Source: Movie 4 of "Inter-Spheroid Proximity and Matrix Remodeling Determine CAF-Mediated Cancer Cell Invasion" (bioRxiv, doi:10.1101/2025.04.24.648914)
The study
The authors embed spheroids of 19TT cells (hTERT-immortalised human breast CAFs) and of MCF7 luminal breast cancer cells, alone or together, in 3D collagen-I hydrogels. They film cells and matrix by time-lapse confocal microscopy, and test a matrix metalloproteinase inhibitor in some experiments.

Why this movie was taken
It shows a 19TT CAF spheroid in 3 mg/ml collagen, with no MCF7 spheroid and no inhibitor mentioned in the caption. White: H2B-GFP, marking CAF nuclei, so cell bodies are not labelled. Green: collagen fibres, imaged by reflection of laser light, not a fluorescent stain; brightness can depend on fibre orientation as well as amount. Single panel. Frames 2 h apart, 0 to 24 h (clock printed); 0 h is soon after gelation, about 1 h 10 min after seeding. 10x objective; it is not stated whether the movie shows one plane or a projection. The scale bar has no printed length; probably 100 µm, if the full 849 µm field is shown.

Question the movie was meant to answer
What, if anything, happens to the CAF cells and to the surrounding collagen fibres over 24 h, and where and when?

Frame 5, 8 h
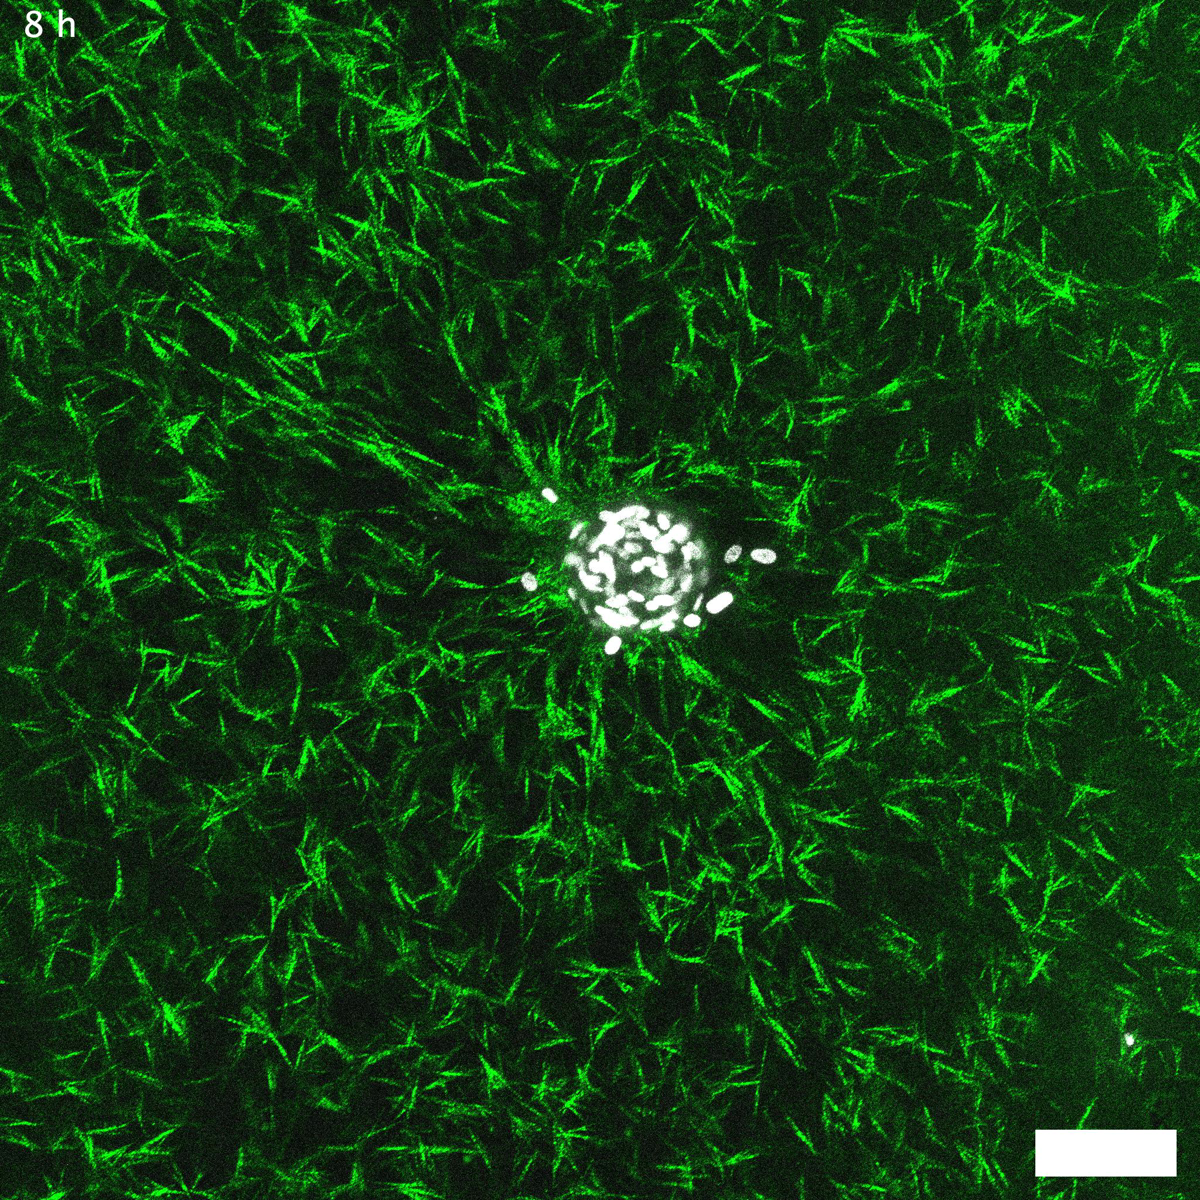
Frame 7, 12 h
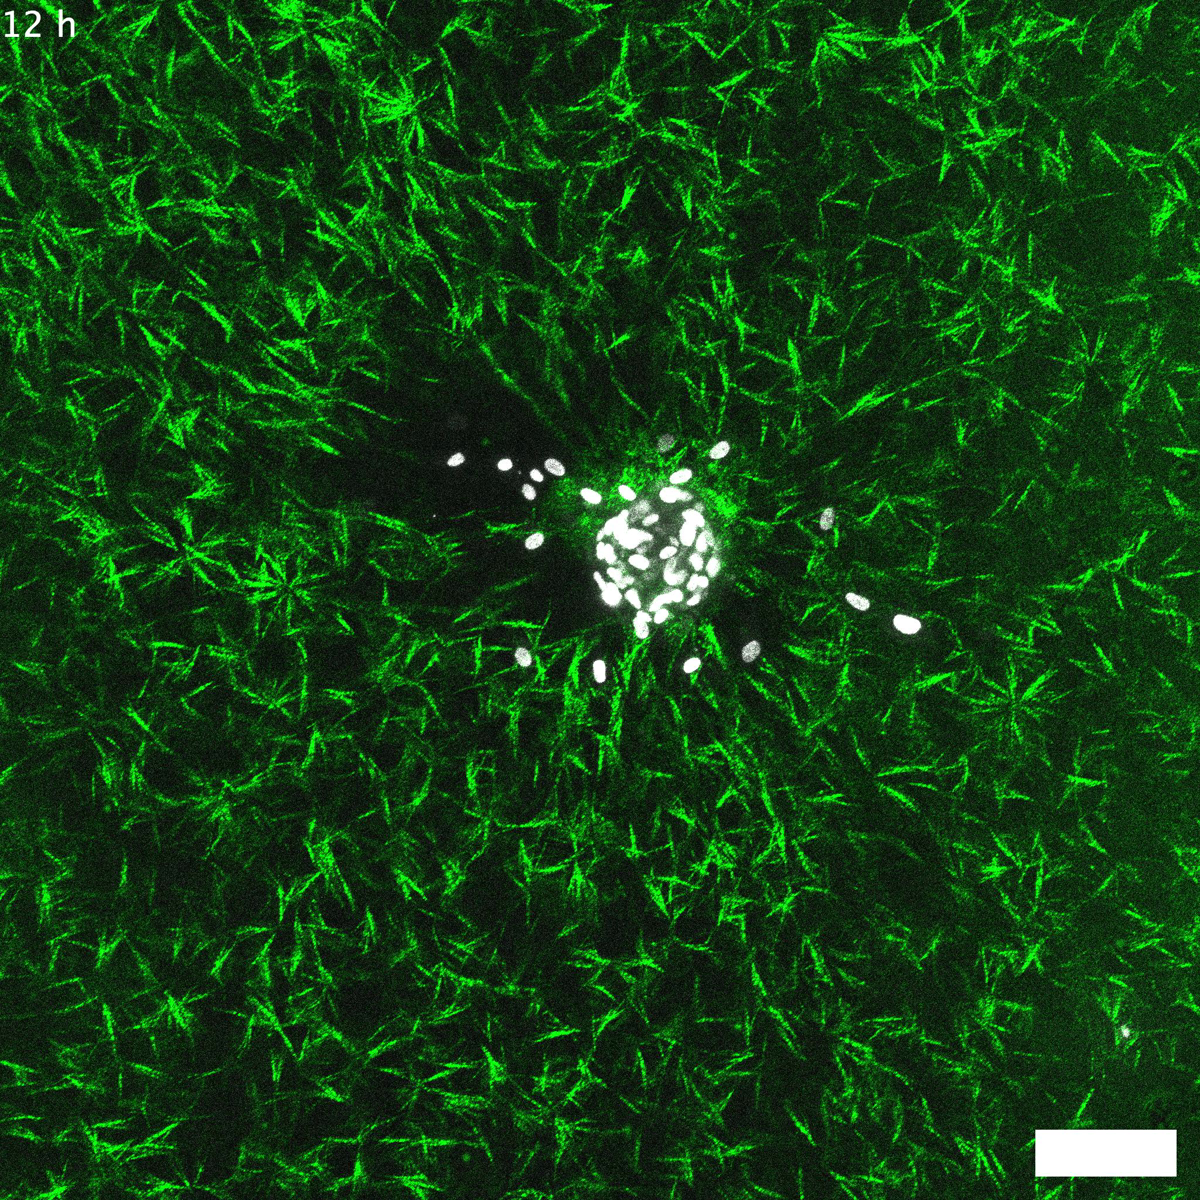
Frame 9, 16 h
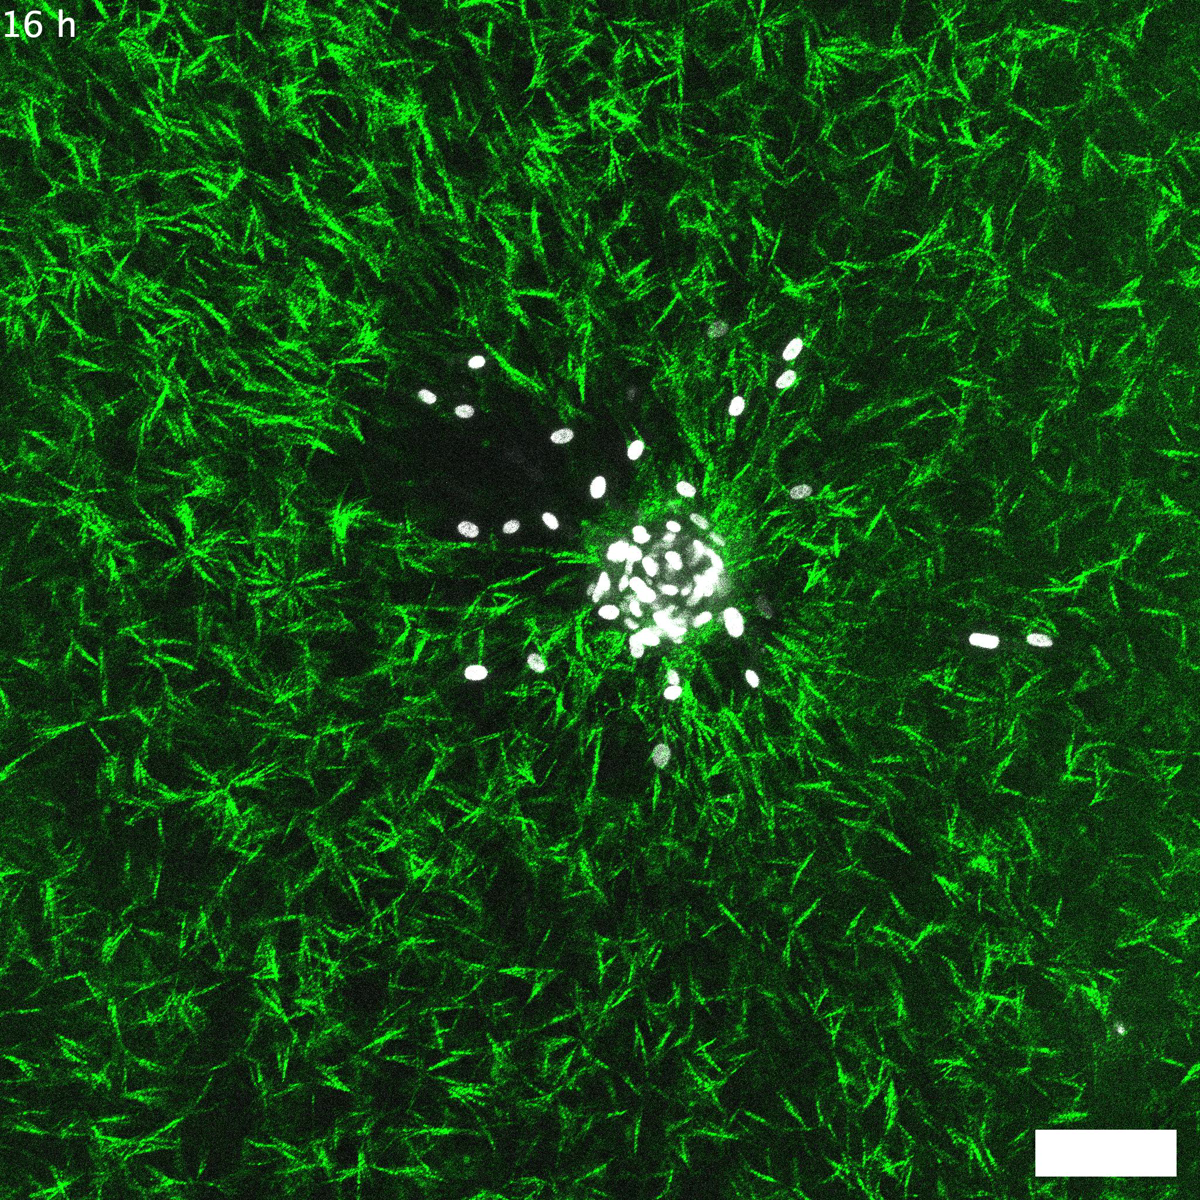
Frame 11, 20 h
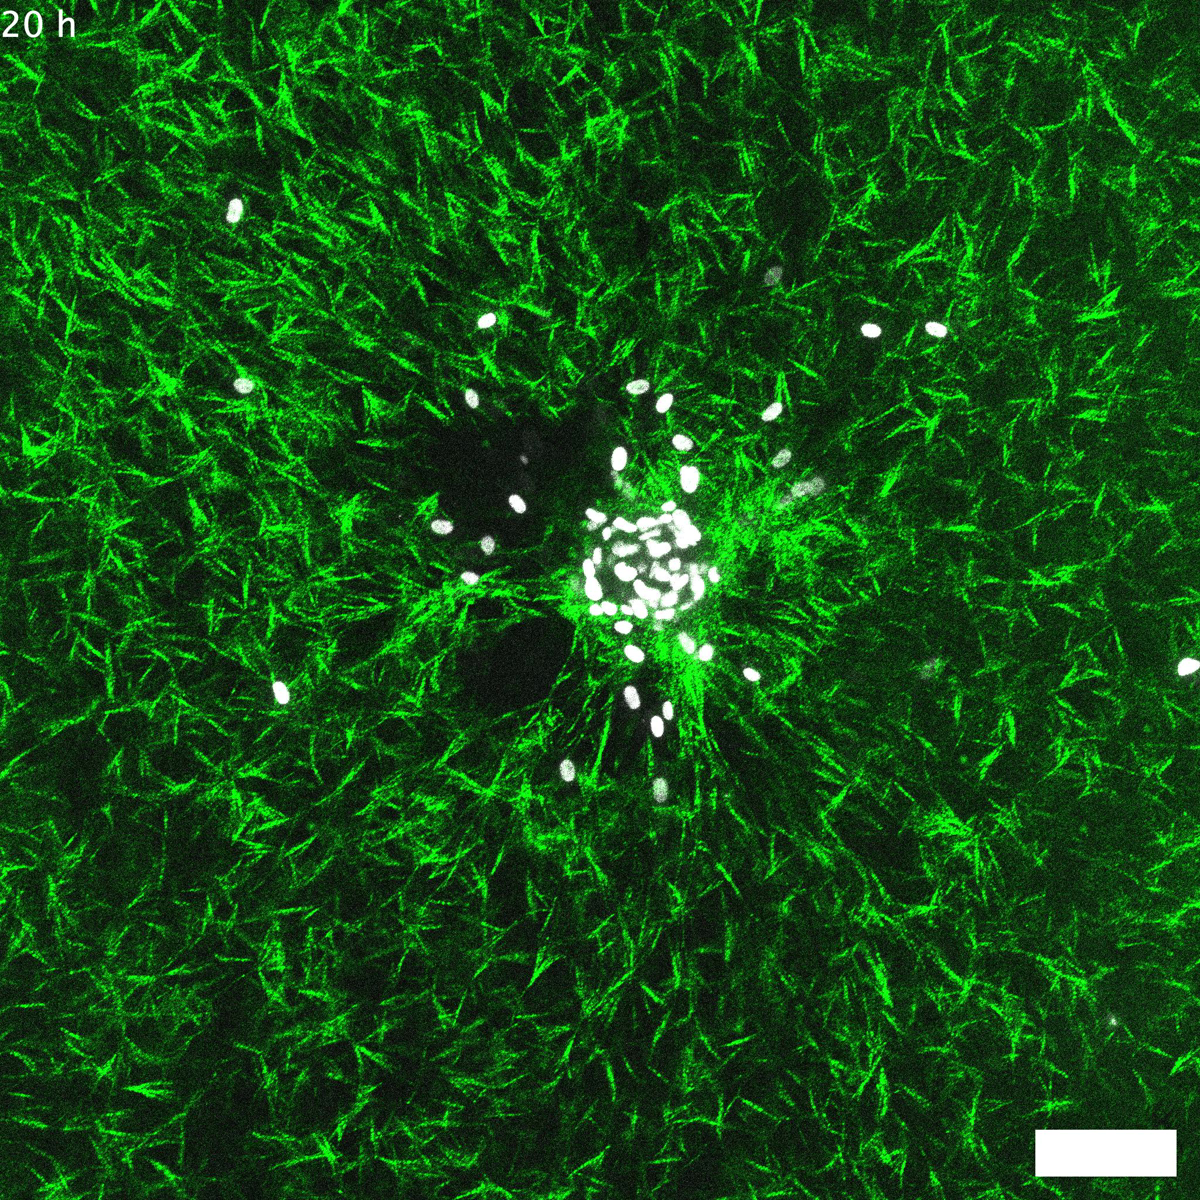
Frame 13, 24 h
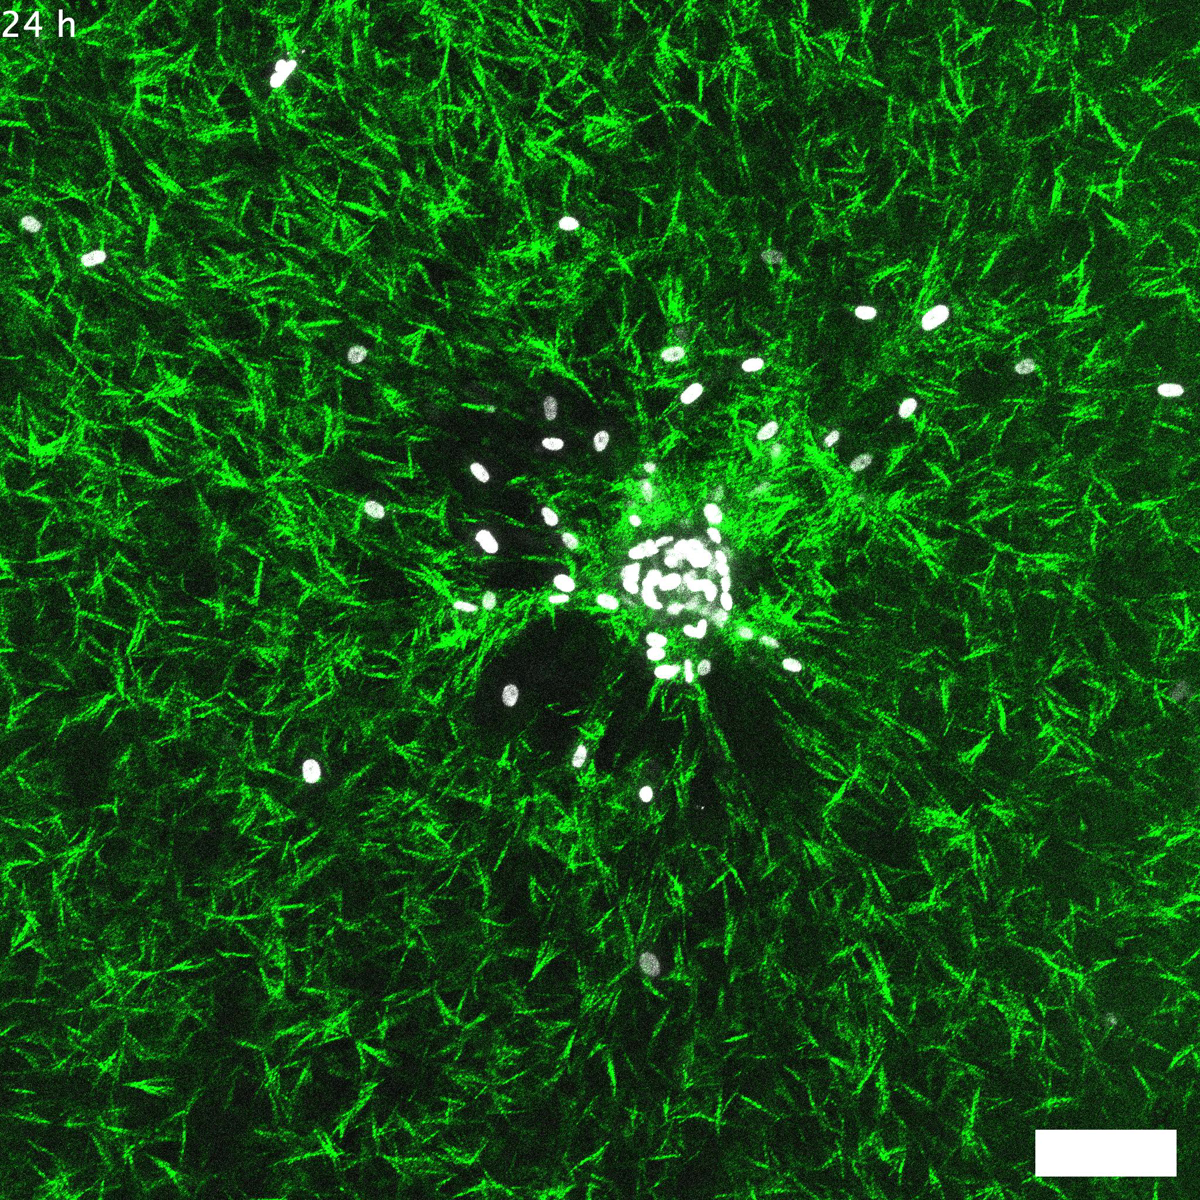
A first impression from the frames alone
The first collagen gap opens with recoil and later partly refills, like a mechanical failure rather than a growing digestion zone. Seen: strands on this flank become dense and radial at 6-8 h. The tract is lost between 10 and 12 h, leaving a dark void. Notes measured fibres beyond it moving about 5-7 µm outward after hours of inward motion. By 24 h thin strands reappear and the dark area is less than half that at 20 h. Established: CAFs load collagen through integrins and actomyosin, and a cut or slipping tense network recoils. Inference: one tensed tract lost its anchorage, and the space refilled by renewed traction, fibres turning into view or new deposition. Progressive proteolysis alone would not predict recoil or partial closure, though a local metalloproteinase cut could trigger the failure.

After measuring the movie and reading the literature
Collagen springs back when fibroblast-pulled strands fail
In two of four untreated films, collagen that tumour fibroblasts had pulled inwards for hours shifted back outwards as a dark gap opened beside the cells, but this spring-back explains only part of the gap, and the later partial refilling was seen in one gap only.

Cause could not be tested: no film here blocks contraction, cuts a strand or shows depth. What follows separates what is seen from what is inferred.

The first reader saw something real. For ten hours collagen on the upper-left flank of this fibroblast spheroid is drawn inwards and a dense radial tract forms. Between 10 and 12 h the tract disappears and the collagen beyond it reverses by about 4.6 µm, while left, lower-left and right regions still move inwards. The gap peaks at 12-14 h and later shrinks to a quarter or a third of its peak; whether 24 h is less than half of 20 h depends on threshold (44% or 58%).

Recoil occurs in 2 of 4 untreated CAF films. Movie 3, a co-culture filmed hourly, is inward in all directions for 12 h; then the left side reverses by +3.3, +5.1 and +10.6 µm per hour as strands between two dark pockets vanish and the pockets merge. A moving MCF7 spheroid shares that field. Movie 7 makes a void with no measurable recoil, and Movie 2 is unclear.

The interpretation holds only in part. Recoil shows stored tension; it does not show that tension opened the gap. In both films much of the signal goes before the reversal. Carrying images forward by the measured motion explains about 8% of the loss in Movie 4 and 36-45% in Movie 3. The rest is lost signal: digestion, or fibres leaving the plane. Proteolysis and recoil are not alternatives, because cutting a loaded fibre also recoils, as laser cuts beside cancer spheroids show (PMC4896628). In the paper an MMP inhibitor keeps the void fraction flat, and in the one inhibitor film opened tracts persist and motion stays inward to 20 h.

A possible mechanical precursor is that the near part of the Movie 4 tract appears reeled in by 20-29 µm at 8-10 h while the far part moves 1-4 µm, though repetitive fibres make the match uncertain.

Refilling was seen in one gap; voids in Movies 2, 3 and 7 do not refill. Renewed in-plane traction does not explain it: the measured motion predicts growth to 17,400 µm2, but the dark area fell to 3,180. Fibres entering from nearby planes, which Fig S3 shows happening, are likeliest; turning fibres and deposition remain open.

The paper shows this sample but skips 12-22 h and, as far as I read, mentions neither recoil nor refilling. I judge it a spontaneous case of known tension release, probably triggered and mostly cleared by cleavage. Fluorescent collagen in z-stacks every few minutes, with myosin and MMP inhibition, would decide.

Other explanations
1. Purely mechanical rupture or slip, no cleavage (about 14%). For: proximal slip of 20-29 µm against 1-4 µm distally before the recoil; sudden merging of pockets in Movie 3; a third or more of that loss follows motion. Against: motion leaves most of the loss unexplained; voids are MMP-dependent in the paper.
2. Proteolysis alone, growing zone (about 12%). For: signal lost before recoil in both movies, gap grows over several frames, inhibitor data; Movie 7. Against as whole story: reversal in 2 of 4 needs stored tension. The reader's claim that proteolysis does not predict recoil fails if the cleaved fibres are loaded.
3. Fibres out of focus or turned, collagen still present (about 11%). For: one section, reflection contrast, refilling. Against: control patches still match at 10-12 h (0.77-0.97), so no global plane jump; local tilt not excluded. It is the reader's own refuting test and cannot be run here.
4. Drift or gel swelling (about 3%). Against: other quadrants keep moving inward.
For refilling: new deposition cannot be tested; brightening alone is unlikely, as the scaled threshold also falls 11,830 to 3,540 µm2.

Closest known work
PMC4896628 (opened at passages), nearest: CT26 cancer spheroids pull collagen; laser cutting beside them gives immediate retraction (strain 11+-5.3%), proving stored tension. Same: spheroid-made tension, reflection imaging, recoil on loss of fibres. Left as new: CAF-driven failure without a cut, over hours, tied to void opening in 2 of 4 movies, and one void that partly refilled.
PMC9936192 (opened at passages): breast CAF spheroid in collagen by time-lapse reflection, densification near and far; passages read describe no failure or recoil.
PMC7854660 (abstract opening only): time-varying collagen deformation by invading spheroids; may contain similar relaxations, not read.
PMC10753497 (abstract opening only): collagen density and proteolysis tune invasion.

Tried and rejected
First drift script failed on a library argument and was rewritten. Rejected: drift; displacement as main cause of the Movie 4 gap from 10 h; in-plane closure; brightening as sole cause of closure.
Against my reading: Movie 7 recoil absent (weak negative, inward motion only about 1 µm per 2 h); Movie 2 unclear; refilling not repeated (0 of 3); signal loss precedes reversal in both positive movies; lower-right quadrant of Movie 4 also went +3.1 µm outward with no gap there, partly from drift subtraction (raw 0.1, 2.0 µm); top region of Movie 3 changes sign from hour to hour, so single-hour values are noisy; distal tract of Movie 4 moved outward again (+3.2 µm) at 16-18 h while the gap was already shrinking.
Not used: automatic dark area for Movie 6, which counts the rim around the spheroid already at 0 h (10,700 µm2); signal budget around the gap, because reflection is not mass. Inhibitor movies 8, 9, 11 were not opened (limit of five).

